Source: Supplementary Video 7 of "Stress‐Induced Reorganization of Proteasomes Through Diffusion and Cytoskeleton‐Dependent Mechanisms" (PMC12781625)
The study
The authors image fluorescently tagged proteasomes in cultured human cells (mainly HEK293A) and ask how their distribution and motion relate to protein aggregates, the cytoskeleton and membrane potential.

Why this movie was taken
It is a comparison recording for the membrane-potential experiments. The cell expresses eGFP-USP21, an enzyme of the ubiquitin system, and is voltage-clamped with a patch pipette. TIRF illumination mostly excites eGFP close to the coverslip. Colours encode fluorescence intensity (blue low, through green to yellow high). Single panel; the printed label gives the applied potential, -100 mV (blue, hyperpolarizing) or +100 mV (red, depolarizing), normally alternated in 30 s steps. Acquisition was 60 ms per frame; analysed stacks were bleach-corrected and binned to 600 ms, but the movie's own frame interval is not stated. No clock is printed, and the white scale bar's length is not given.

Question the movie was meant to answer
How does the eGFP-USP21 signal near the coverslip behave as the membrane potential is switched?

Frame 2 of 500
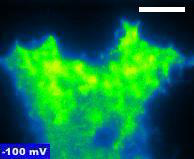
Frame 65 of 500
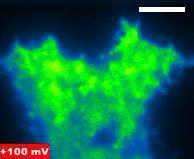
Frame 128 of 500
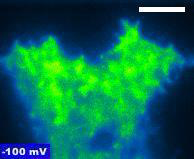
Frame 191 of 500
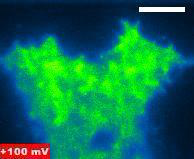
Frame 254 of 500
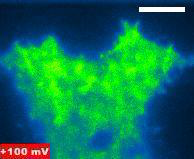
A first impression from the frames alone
Cell-body USP21 signal follows the voltage in early cycles and weakens with repetition. Frames and earlier measurements: cell-body signal rises at +100 mV and falls at -100 mV in the first two cycles (about +4%, -7%, +8%, then -3 to -4%), with little matching change in the lobes, and later switches give almost nothing. Established: the field is confined to the bilayer, so a soluble enzyme should not follow it directly. Inference: the cell body probably changes its distance from the glass, through cortical tension, volume change from sustained ion flux or fluid exchange at the pipette. The weakening could be cortical adaptation, an equilibrated cytosol, or loss of true voltage control as the seal or access resistance drifts. This is a comparison recording, so a small, opposite-signed response compared with another recording of the study (Supplementary Video 6) matters for what counts as a voltage effect on other tagged proteins. Limits: one cell, changes starting 2-4 frames before the label, and slow recovery before the second switch.

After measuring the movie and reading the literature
"Unresponsive" control protein brightens with voltage under cell body
In the one control cell shown, the signal under the cell body rose at +100 mV and fell at -100 mV at 8 of 9 switches, by a few per cent and mostly in the early cycles, while the front lobes showed no such step; the cause is untested.

The cause of this signal could not be tested: there is no height or volume marker, no current record, and one USP21 cell. What can be said is what the pixels do.

This cell is the paper's negative control for the claim that voltage moves proteasomes. Behind the bright attached patches, fluorescence rises at +100 mV and falls at -100 mV at 8 of 9 printed switches, one of which is shared with the lobes. Plateau changes are about +3, -4, +6, -1 and +2% over the first five, then weaker. The clearest event, frames 96-98, is a 4-5% body drop within a second or two, with lobes and sharpness unchanged.

The largest body changes recur about every 52 frames with alternating sign. The separate PSMD14 recording also fits 52, so the printed 50-frame label is probably approximate. On that grid the mean step is 2.2%, against -0.1% in the lobes; a 2% injected step is recovered. The p of about 1e-4 is optimistic because the grid was fitted. Steps shrink with repetition (rank correlation -0.83).

PSMD14 behaves differently: a 5-7% triangular wave, falling through +100 mV. The lobes here carry a weak triangular wave of 1.4-2.1% in the same phase, but the background carries one too, so it may partly be correction.

My preferred inference is mechanical: the cell body shifts or changes shape by a few nanometres. A 4.5% change needs 3-7 nm, near known HEK deformations; the larger changes would exceed them, and slow onsets suggest volume or pipette pressure instead. Redistribution of USP21 remains possible, since it associates with microtubules and centrosomes.

The paper reports no USP21 response. Fig 3D shows one trace without steps, Fig S8E six low rates with one higher, and peak detection needs 3% prominence, while this whole-cell step is 0.7%. Regional behaviour is not reported. Fig 3D does not match this movie's whole-cell trace.

Evidence against: single changes of similar size are common in the trace (SD 2.0%); background subtraction flips the fifth step; sigmoid fits disagree between body regions; a body drop at 388-390 matches no switch; Video 5's map is ambiguous. The proteasome result is not overturned. In this one cell the control is not silent, and movement should be measured.

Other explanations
1. Current-driven volume change or electro-osmotic pressure at the pipette moving the body (25%). For: gradual recoveries; 30 s of sustained current (Fig S8). Against: the 96-98 drop takes 1-2 s. Untested.
2. Real USP21 redistribution (10%). For: USP21 is microtubule- and centrosome-associated, so 'soluble enzyme' is not a safe premise. Against: breadth and speed of the drop. Untested.
3. eGFP brightness change from pH or chloride (7%). Against: it should also reach the lobes. Untested.
4. Drift, correction or chance (13%). For: one cell, fitted grid, multiplicative correction with background rising more than threefold, an unexplained drop at 388-390, inconsistent sigmoid fits. Against: alternating sign at 8 of 9 labels, regional confinement, smooth correction.
5. Global focus jump at 96-98: rejected for that event, since lobe intensity and sharpness are unchanged. A tilt was not excluded.

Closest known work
Nearest opened: PMC6290013, HEK-293 deformation up to about 3 nm during action potentials, centre and edge differing; it cites about 1 nm per 100 mV by AFM. Left as new: only the regional, step-like TIRF signal in a control protein over 30 s steps with decline, in one cell; not a proven movement.
PMC12781625 (source, opened): same recording, reported as no response.
PMC5117204 (opened): USP21 is microtubule- and centrosome-associated; no voltage work.
PMC2794884 (not opened; search hit): TIRF with patch clamp, about exocytosis.

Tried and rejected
Global focus or lamp change at 96-98. In-plane movement: at most 0.12 px. Display curve: signs agree in green, luma and inverted index. 'Later switches give almost nothing' is too strong: grid steps of 1.6-2.0% recur at 254, 306 and 410, but the last vanishes in the ratio and those at 358 and 461 are under 1%. 'Starts 2-4 frames before the label': a true half-cycle near 52 frames explains it better, without a command record to prove it. Lobes as a flat reference: they carry a 1.4-2.1% triangular wave phased like PSMD14, and the background shows a 0.9-1.2% triangular term too (p 0.004-0.04), so that lobe wave may partly be a correction effect. Title and abstract searches found no TIRF cell-height study under clamp; that is not proof of absence.

